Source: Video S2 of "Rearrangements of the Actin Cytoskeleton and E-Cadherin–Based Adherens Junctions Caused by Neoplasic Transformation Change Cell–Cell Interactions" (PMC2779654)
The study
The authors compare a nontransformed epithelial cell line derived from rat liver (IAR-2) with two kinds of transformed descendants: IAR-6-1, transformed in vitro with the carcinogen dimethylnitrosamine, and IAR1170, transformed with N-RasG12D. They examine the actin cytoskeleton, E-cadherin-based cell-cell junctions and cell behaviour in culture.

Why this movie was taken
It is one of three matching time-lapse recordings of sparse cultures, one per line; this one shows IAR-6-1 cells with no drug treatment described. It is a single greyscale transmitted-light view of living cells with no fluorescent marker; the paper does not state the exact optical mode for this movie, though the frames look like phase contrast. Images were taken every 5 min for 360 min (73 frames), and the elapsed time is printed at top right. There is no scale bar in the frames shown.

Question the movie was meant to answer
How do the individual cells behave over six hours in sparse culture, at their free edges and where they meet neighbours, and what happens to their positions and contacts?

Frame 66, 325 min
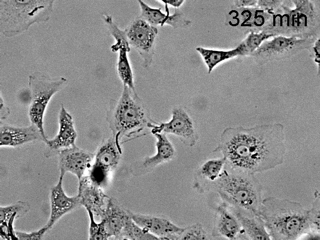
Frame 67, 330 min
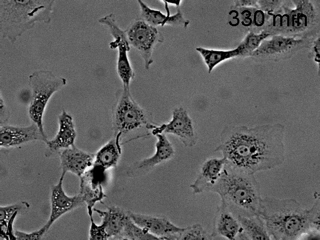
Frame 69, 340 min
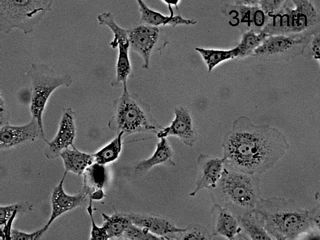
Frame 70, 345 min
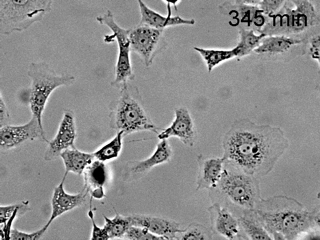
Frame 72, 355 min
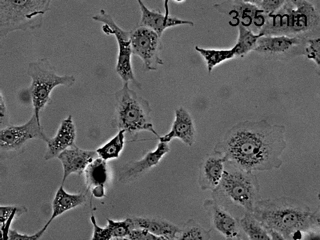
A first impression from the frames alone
Two adjacent cells contract in the same five-minute step and do not respread. Between 325 and 330 min the central cell narrows and becomes much more phase-dense while the cell under the dark body pulls its margin into a jagged edge. Other contracted edges in this movie usually restart a lamella within 10-30 min, but the central cell stays dark and taut to 360 min. Other neighbours touching the same region do not darken to the same extent. Near-synchrony plus persistence suggests a shared trigger rather than two independent edge retractions: mechanical coupling (one cell loses anchorage and the other recoils), a local calcium or injury signal, or early death or mitotic rounding. The background also darkens at 330 min, which may exaggerate the density change but cannot create the loss of spread area.

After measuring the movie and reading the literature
Two touching cells pull in together, seen once
In one film of transformed rat liver cells, two cells on either side of a clump of debris pull in during the same five-minute interval as the sheet tears and stay pulled in for the last half hour, probably because a strained link gave way, though the link and the cause were not seen.

Cause was not testable here: there is no reporter, no cutting or force measurement, no sampling faster than five minutes, and the contact in question lies under debris. What follows is one event in one film, with no repeat in four other movies, of which only one is comparable.

The event itself is real. The central cell's normalised density had never changed by more than 0.21 in a frame over 65 frame steps; it then changed by 1.03 between 325 and 330 min and stayed dark to 360 min. The camera background falls in the same frame, but recovers at 345 min while the cell stays dark. In the same interval the lower cell tears from the cells below it, leaving strands, and collapses to a lump. Neither respreads in the remaining half hour, though the central cell's outlined area fluctuates and its darkness eases slightly at the end.

Of five cells round the debris or tear, two change abruptly, one was taut at its edge beforehand, one darkens later, and one hardly responds. That order, together with a widening gap beside the lower cell and a 10-pixel shift of the central nucleus away from the break, favours release of a strained link, at about 65%. This is inference. The gap grew unevenly, and an earlier gap in the same cluster closed without a tear, so gaps predict little. Some simple measures missed the event: the area-loss ranking and dark-pixel counts in fixed boxes. The central cell darkened for about 20 min, too slow for elastic recoil alone; contraction after loss of adhesion, known in other cells, may have followed.

Coincidence, a chemical signal and death of the lower cell remain open. Division is unlikely: the central cell's nucleolus persists, and the lower cell showed one five minutes before. A dividing cell in the IAR1170 film looked different and its neighbours did not contract.

Persistence is not special. The one isolated cell in view stayed dark and contracted for 75 min with no touching neighbour contracting at onset, which meets part of the first reader's own refutation test. Its darkening was more gradual.

The paper uses this movie to say that contacts are unstable and often break; Fig 2B shows the contracted cells without marking them. Rupture and rounding after loss of adhesion are known. What remains is one unmarked example, whose shared trigger is neither shown nor excluded.

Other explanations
None is excluded by a reporter.
Coincidence of two separate retractions (about 12%). For: retractions are common here, and this is one event picked after the fact. Against: a step five times the largest earlier one (1.03 against 0.21), in the frame its neighbour tears.
Calcium or other diffusible signal (about 10%). For: same 5-min step, slow continued darkening. Against: the left neighbour hardly responds and the bottom-left edge is taut beforehand.
Death or injury of the lower cell as trigger (about 10%). For: smooth nearly featureless lump with fibres. Against: no blebbing seen, nucleus looked normal at f66. Fate unknown. The central cell keeps nucleus and nucleolus to f73.
Mitotic rounding (about 3%, lower cell). Against: nucleolus 5 min earlier; the dividing cell in S3 (1 of 1 examined closely) loses its nucleus image, shows a plate and divides f76-85 with no neighbour contracting. Central cell: nucleolus persists.
The dark body pulling on both cells: it stays in place; not separately measured.
Exposure as sole cause: ruled out for the central cell.

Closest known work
Nearest: PMC2779654 (source; Fig 2, Fig 5 and passages opened): same movie, contacts break; paired recoil not described.
PMC7140442 (opened): EGF-treated IAR-20; gaps appear and cells detach; it summarises the earlier view that traction and actomyosin contraction contract the rear and mechanically disrupt contacts. Differs: EGF, dense culture.
PMC10165398 (opened): partial loss of adhesion triggers ROCK/actomyosin rounding of interphase cells within about 15 min, with retraction fibres. Differs: enzyme-forced, HeLa, no linked neighbours.
PMC11525174 (opened): cracks run along cell interfaces in stretched MDCK sheets. Differs: applied stretch, suspended sheet.
PMC6893293 (search abstract only, not opened): calcium bursts contract single fly cells within about a minute, confined to the target cell.
What is left as new: one unmarked example of two cells contracting in the same 5-min step; no new mechanism.

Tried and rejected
Exposure switch as sole cause: rejected. Fixed-box dark fraction: insensitive. Tracks 'triUR' and early 'left' in a check were wrong (speck, halo) and were redone. Automatic area-loss ranking is dominated by debris and lamellae and did not pick this event. Recovery times of other retractions were not measured systematically, so the first reader's 10-30 min claim is unverified. Which cell contracted first could not be resolved. A paper id given in my first draft under closest_known (PMC6931947) came from no tool result and has been removed.

